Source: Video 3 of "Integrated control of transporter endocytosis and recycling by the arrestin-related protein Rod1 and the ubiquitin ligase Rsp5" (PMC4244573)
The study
The authors use microfluidics and live-cell imaging in budding yeast to study how nutrient signals control the trafficking of membrane transporters, and what the arrestin-related protein Rod1 does in it.

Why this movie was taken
To compare wild-type and rod1Δ (ROD1 deleted) cells side by side in one chamber. All cells express Jen1-GFP, a tagged monocarboxylate transporter, and were grown in lactate medium before glucose was added. The rod1Δ cells were pre-stained with the vital dye CMAC to identify them; the panels are labelled as Jen1-GFP only, and the CMAC channel does not appear to be shown, so genotype may not be readable from the frames. Left: Jen1-GFP in green. Right: the same images in the 'Fire' lookup table, which colours pixel intensity (0 black/blue to 255 yellow/white; bar at far right). Spinning-disk confocal, 100× objective, denoised. The movie opens with a title card; the printed clock (apparently min:s) ends at 20:00 and the caption gives 20 min after glucose addition. No scale bar is visible.

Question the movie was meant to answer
How do the distribution and intensity of Jen1-GFP behave over time after glucose addition, and do the two genotypes differ?

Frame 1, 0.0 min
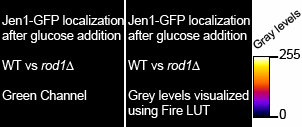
The system is budding yeast switching carbon source. Cells growing on lactate make Jen1, a proton-coupled monocarboxylate transporter that sits in the plasma membrane and brings lactate in to be respired. When glucose arrives, Jen1 is no longer needed. Other work shows that yeast then repress the JEN1 gene and remove the existing protein: the ubiquitin ligase Rsp5 tags the transporter, endocytosis carries it to endosomes, and sorting into multivesicular bodies delivers it to the vacuole for degradation. Rsp5 needs adaptors to find its cargo, and Rod1, an arrestin-related protein regulated by glucose signalling through Snf1 and PP1, is one of them.

The experiment puts wild-type and rod1Δ cells in the same chamber so that both meet the same glucose. Jen1-GFP reports where the transporter is: a peripheral rim would mean plasma membrane, puncta probably endosomes or Golgi, and a diffuse interior signal probably vacuole, where GFP tends to outlast its partner. If Rod1 acts at internalization, mutant rims should persist; if it acts later, Jen1 could enter but fail to reach the vacuole.

No cells are visible yet, only the title card naming the comparison, so the starting state of Jen1 cannot be judged.

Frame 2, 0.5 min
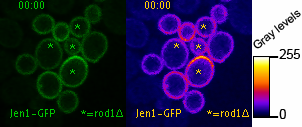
At the start of the response (printed clock 00:00), both genotypes hold Jen1 at the plasma membrane, as expected of cells importing lactate. Jen1-GFP outlines every in-focus cell as a rim, while most interiors are dim, so little is in endosomes or vacuoles; one unmarked cell has a faint spot just inside its rim, too slight to call an endosome. Asterisks mark four rod1Δ cells, so genotype is readable after all, and the unmarked neighbours are presumably wild type.

Rod1 is therefore not needed to make Jen1 or deliver it to the surface. Rim intensity varies between cells without following genotype: one rod1Δ cell has the brightest rim and another one of the faintest, probably reflecting differences in expression. Each cell should be compared with its own start. The brightest mutant also concentrates Jen1 in a crescent on one side, perhaps from polarized delivery and slow diffusion in the yeast membrane. No glucose response is visible yet.

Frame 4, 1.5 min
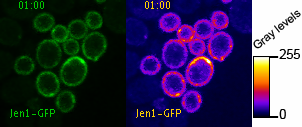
Between 00:30 and 01:00 the cells change abruptly, in a way that looks more physical than Rod1-dependent. Most cells of both genotypes contract by about 6–11% in diameter and pull slightly apart, while their Jen1-GFP rims turn patchier and roughly 15–25% brighter, close to what the same Jen1 crowded into a smaller, perhaps folded, membrane would give. The new medium may have arrived with a jump in osmolarity that draws water out. Glucose alone is not a sure cause, however: in a companion movie of the same two strains, cells with clear outlines keep their diameter to within 1–2% over the first minutes of glucose. A pressure change during the exchange is therefore as likely, and a focus shift could contribute, since out-of-focus neighbours brighten slightly.

New Jen1 synthesis is an unlikely cause, because the rise takes under 30 s and appears in nearly every cell. The bright patches lie in the rim in wild-type and rod1Δ cells alike (the asterisks are gone, but positions identify the mutants), with the strongest in the mutant's existing crescent. They may be membrane folds or early endocytic sites, but no clear internal endosomes have formed in the in-focus cells. So Jen1 is still at the surface, and the genotypes have not diverged.

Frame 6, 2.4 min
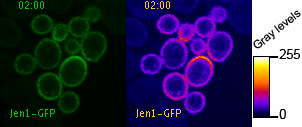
Over this minute the cells swell back, and the surface changes of the contraction reverse. In-focus cells regain several percent in diameter, and neighbours touch again. The bright patches in their rims smooth out within the first 30 s, while swelling continues to 02:00. This favours membrane folding or crowding over endocytic sites, since the patches fade in both genotypes without matching endosomes appearing inside. Water may have returned as glucose entered and internal solutes rose, although the end of a pressure change during medium exchange could do the same.

Rims also dim, but this does not yet show Jen1 loss: it mostly undoes the earlier brightening. Three small cells, two wild type and the smallest mutant, look filled and hazy because they have left focus, not because Jen1 moved inward. The mutant's crescent persists, less intense. Faint spots lie inside the edge of the wild-type cell beside it, but a similar signal was there at 01:00, so endosome formation is unproven. Jen1 remains largely at the surface in both genotypes.

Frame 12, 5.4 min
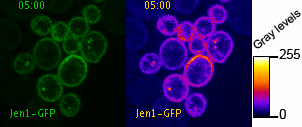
Jen1 is now entering wild-type cells, while none of the four marked mutants shows a bright internal spot. From about 03:30, bright spots appear in one small wild-type cell, then by 04:00–05:00 in several others, including the leftmost cell, the large rightmost one and the cell below the crescent-bearing mutant. These are probably endosomes collecting Jen1 from many small endocytic vesicles, although Golgi would look similar. Surface Jen1 is the likely supply, but that pool has barely shrunk: rims look patchier in these cells, yet their median brightness at 05:00 is still within about 15% of the start. The small cell's spot changes position and is gone by 05:00, more likely carried out of the focal plane than degraded that fast.

All four mutants keep continuous rims and show at most faint interior specks. They include the brightest rim and one of the faintest, so Jen1 amount alone does not explain the difference. The topmost cell, which is unmarked, has no bright spot yet either, so onset varies among wild-type cells. This suggests that Rod1 speeds the accumulation of Jen1 inside, through faster entry or less return to the surface, though a mere delay in the mutants remains possible. No clear vacuolar filling has appeared yet.

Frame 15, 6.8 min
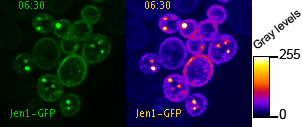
Internalized Jen1 is now being concentrated into a few endosomes in wild-type cells. Spots brighten in six of the seven, including the bottom cell, whose interior was only hazy at 06:00 and holds two strong spots by 06:30. The small wild-type cell near the top shows two bright spots and a fainter one at 05:30, then one larger, saturated spot that persists from 06:00. That suggests endosome fusion or clustering, although movement through the focal plane could also contribute. Rims are now measurably weaker in these cells, most clearly in the leftmost cell and the cell below the crescent-bearer, at about 70–75% of their start, so surface Jen1 is the likely supply. The rightmost cell's spots lie around dark interior areas, probably vacuoles, which remain unfilled.

All four mutants keep continuous rims and lack strong spots; of the two spotless cells at the upper right, one is a marked mutant and the topmost is a slow wild type. The mutants are not static, however. The crescent loses about a quarter of its brightness between 05:00 and 06:30 while the opposite side of the same rim hardly changes, which uniform bleaching would not produce. Jen1 may be spreading along the membrane from the crescent or being taken up slowly there; that cell has one weak speck at 06:30. Rod1 thus speeds surface clearance, but entry and return to the surface cannot yet be separated.

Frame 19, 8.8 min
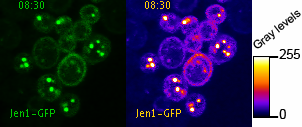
Wild-type cells keep moving Jen1 from the surface into endosomes. In the leftmost cell and the cell below the crescent-bearer, spots brighten to saturation and gather into doublets or clusters, while the rims fall to about half their starting brightness; the rightmost and bottom cells are not far behind. Endosomes are probably docking or fusing, though spots crossing the focal plane also alter the counts. Vacuoles still show no clear filling.

The topmost wild-type cell is slower. It forms distinct spots only by 08:00–08:30, and its rim has not yet weakened, so spots become visible before much of the surface pool is lost.

The mutants are not fully blocked. From 07:00 the crescent-bearer holds weak internal spots that persist to 08:30, the smallest mutant shows two by 08:00, and the large faint-rimmed cell keeps one speck. All retain most of their rim signal, though the smallest is hazy at 08:30. Other adaptors or basal endocytosis may bring in some Jen1; in other work the arrestin Bul1 acts redundantly with Rod1 in Jen1 endocytosis (PMC6387238). Jen1 could then either enter slowly or enter and be recycled, keeping endosomes faint and rims intact.

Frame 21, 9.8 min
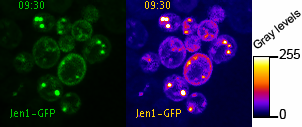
Jen1 is now visible inside the rod1Δ cells more clearly, without loss of their surface pool. The smallest mutant holds a bright compact spot at 09:00, and by 09:30 the crescent-bearer holds two between its rim and a large dark interior, probably the vacuole. The large faint-rimmed mutant and the marked mutant at the upper right show several weak, scattered patches, and these three larger mutants keep continuous rims. Some Jen1 therefore probably enters without Rod1, but mostly stays in dimmer compartments than the saturated endosomes of wild-type cells. That fits slow uptake or recycling to the surface.

Part of the change at 09:30 comes from a shared shift of focus: the topmost cell and the smallest mutant turn small and hazy together, the leftmost cell's strong endosomes almost vanish, too fast for degradation, and the large mutant gains its interior patches in the same 30 s. The upper-left cell loses its bright spot at 09:00 and then shows three. The shift may exaggerate the mutant signal, but the smallest mutant's spot and the crescent-bearer's earlier ones preceded it. Vacuoles remain unfilled.

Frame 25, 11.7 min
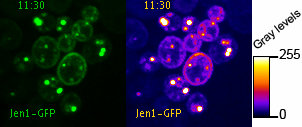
Wild-type cells are concentrating Jen1 into bright endosomes as their surface pool runs down. The upper-left cell's separate spots gather into one saturated mass. The small cell beside it and the bottom cell build saturated spots from weaker ones, and the rightmost cell's spots pair up while its rim drops below half its starting brightness. Docking, fusion and continued cargo delivery would all do this, although focus still contributes: the leftmost cell's spots vanish at 10:00 and return by 10:30. No vacuole has clearly filled, so delivery there, or its visibility, lags uptake.

The rod1Δ cells keep continuous rims, but their internal Jen1 is real. The crescent-bearer holds a compact spot near the same place throughout, and the large faint-rimmed cell keeps two from 10:30, which a momentary focus shift would not explain. The crescent-bearer's spot briefly reaches the display maximum at 11:00, and one in the upper-right mutant comes close by 11:30. Brightness alone therefore does not separate the genotypes; rather, mutant spots are much smaller, so they hold less Jen1 than the wild-type masses. This is consistent with slow Rod1-independent entry, entry balanced by recycling, or some of the spots being Golgi.

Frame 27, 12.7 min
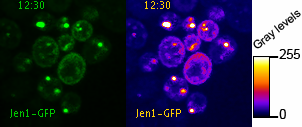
Wild-type endosomes look more like mobile clusters that touch and separate than compartments steadily fusing. The upper-left cell's saturated mass appears as two bodies at 12:00 and one elongated body at 12:30, and the bottom cell goes from one main spot to a cluster and back. This weakens the earlier reading of fusion and progressive concentration. The dimming of the leftmost cell's spot is not evidence of degradation: the topmost cell turns hazy as well, suggesting a focus shift. Vacuoles still show no clear filling.

In the rod1Δ cells, internal Jen1 is changing shape while surface Jen1 persists. The crescent-bearer's compact spots give way to irregular patches, then faint interior signal, as its rim blurs, so movement or focus could explain their loss. The upper-right mutant gathers spots that reach the display maximum at 12:00–12:30, though they stay small, and the smallest mutant beside it shows an elongated band. These may be clustered endosomes, Golgi or membranes beside a vacuole. Internal Jen1 without rim loss still fits slow entry or recycling.

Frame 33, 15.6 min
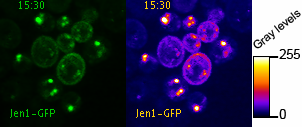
Both genotypes seem to have reached a near-steady distribution of Jen1, while the compartments holding it keep moving. Rims of the six wild-type cells still in focus have fallen to roughly 25–45% of their start, part of that being haze, and Jen1 sits in a few bright endosomes that scatter and regroup. In the cell below the crescent-bearer, a compact spot spreads into an arc of small bodies beside a dark interior at 13:30–14:00, then is compact again by 14:30. The leftmost cell's spot dims at 14:30–15:00 and returns by 15:30, so motion or focus, rather than degradation, explains such losses. The dark areas, probably vacuoles, remain unfilled, so degradation has no visible support yet.

The four marked rod1Δ cells are now the only ones with continuous rims, at about 85–90% of their starting brightness, so genotype and surface retention match cell by cell. Their internal spots come and go: the upper-right mutant's reach the display maximum at 13:30 and brighten again at 15:00, but they do not build into the large, lasting masses of wild-type cells. That fits slow entry or entry balanced by recycling, with Golgi possibly contributing.

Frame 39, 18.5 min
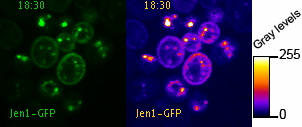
Wild-type endosomes holding Jen1 are regrouping, now partly around the probable vacuole. In the cell below the crescent-bearer, separate bright spots give way from 17:30 to a broken arc of small bodies bordering a dark interior, plus one brighter spot. These are probably endosomes gathered against the vacuole, though Jen1 on its membrane could look similar. The lumen stays dark, so delivery remains unproven. The bottom cell's endosome dims strongly by 16:30 and partly returns, while the leftmost cell's brightens at 17:00. Opposite changes within a minute of each other point to organelles moving individually through the focal plane, rather than a shared focus shift or degradation.

The four rod1Δ cells keep their rims, yet form sharper internal spots, clearest at 18:30 in the two smaller ones, where they again reach the brightness of wild-type endosomes. Jen1 probably enters without Rod1, but slow uptake, recycling or Golgi signal could still explain spots alongside an intact surface pool.

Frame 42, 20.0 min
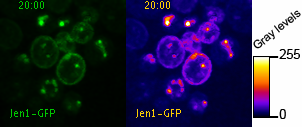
By 20 min, wild-type cells have largely cleared Jen1 from the surface but have not visibly delivered it into the vacuole. The six measurable wild-type rims are at about 20–40% of their start, part of it haze. In the cell below the crescent-bearer, the broken arc becomes a ring of separate bodies around a dark lumen. That beaded form favours endosomes gathered against the vacuole over Jen1 spread along its membrane. The rightmost cell's endosomes line up as an elongated chain, while the leftmost cell's fade, probably by leaving focus.

All four rod1Δ cells still hold Jen1 at the surface, with rims at about 70–90% of their start, although the smallest one's rim blurs and its compact spots give way to broader patches. In the crescent-bearer, one spot persists, while another body brightens beneath the crescent by 19:30 and is continuous with it at 20:00. This could be Jen1 recycling to the membrane, or simply an endosome lying against it. So Rod1 promotes efficient surface clearance, but the movie cannot settle whether it drives entry, prevents recycling, or both. Other work supports both an entry and a sorting role: without Rod1, internalization of Jen1 is partly impaired and its later sorting to the vacuole is impeded (PMC6387238).

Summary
Lactate-grown yeast hold the transporter Jen1 in the plasma membrane. Other work shows that glucose triggers Rsp5-dependent ubiquitylation, with Rod1 and Bul1 as partly redundant adaptors (PMC6387238), then endocytosis and vacuolar degradation. By the printed clock, seven unmarked cells and four asterisked rod1Δ cells all start with Jen1 at the surface (00:00). Most shrink briefly by 6–11% in diameter with brighter, patchy rims (01:00), and recover by about 02:30. From about 03:30, wild-type cells accumulate Jen1 in internal spots, probably endosomes, before their rims weaken. By 08:30 spots saturate in most of them while rims are near half to two-thirds of their start; by 15:00 rims are at 25–45%. The topmost wild-type cell lags. The spots then cluster and separate repeatedly, and in one cell form a beaded ring around a probable vacuole (20:00). No vacuole visibly fills. The rod1Δ cells keep 70–90% of their rim signal to 20:00, yet gain internal spots from about 07:00, smaller than wild-type ones but at times as bright. Rod1 therefore promotes efficient surface clearance.

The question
The movie answers partly: distribution clearly, intensity and mechanism less so. Rims fall to about 20–40% of their start in the six measurable wild-type cells by 20:00, part of that being haze, and only to about 70–90% in all four mutants. The bright crescent of one mutant loses about 40%, more than the rest of its rim, so bleaching alone does not explain it; some mutant Jen1 does leave or spread. Total Jen1 cannot be judged, because spots saturate and leave focus. Only four mutants were followed, by position after the asterisks vanished. A companion movie of the same two strains agrees: at 20 min wild-type rims are below 20% and rod1Δ rims still above half in the cells measured. Whether Rod1 drives entry, prevents recycling, or both remains open here.

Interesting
1. Jen1 appears inside rod1Δ cells with most of the rim retained (07:00–20:00). This could be Rod1-independent entry followed by recycling, slow uptake, or Golgi signal. I am fairly sure of the spots, but not of their origin. In the companion movie, mutant spots are also transient in two of three cells while rims persist, which would suit recycling. Photoconverting surface Jen1, with endosome and Golgi markers and a recycling mutant, would separate these.

2. Both genotypes shrink and swell back before visible internalization (00:30–02:30). An osmotic response could fold or crowd the membrane, and the rim brightening fits the same Jen1 in less membrane. I am fairly sure of the shrinkage but not of its cause: clearly outlined cells in the companion movie do not shrink on glucose addition, so pressure during this exchange is as likely. Matched sorbitol, a medium-only switch and z-stacks would test it.

3. Late wild-type spots gather around a dark interior without filling it (17:30–20:00). Endosomes may tether at the vacuole before delivering Jen1. I am only weakly sure, because one cell shows it clearly and weak luminal GFP may go undetected. In the companion movie, wild-type signal turns diffuse from about 25 min and fades by 45 min, so delivery may simply come after this movie ends. A vacuolar membrane dye, a longer movie, fusion mutants and blots for free GFP would help.

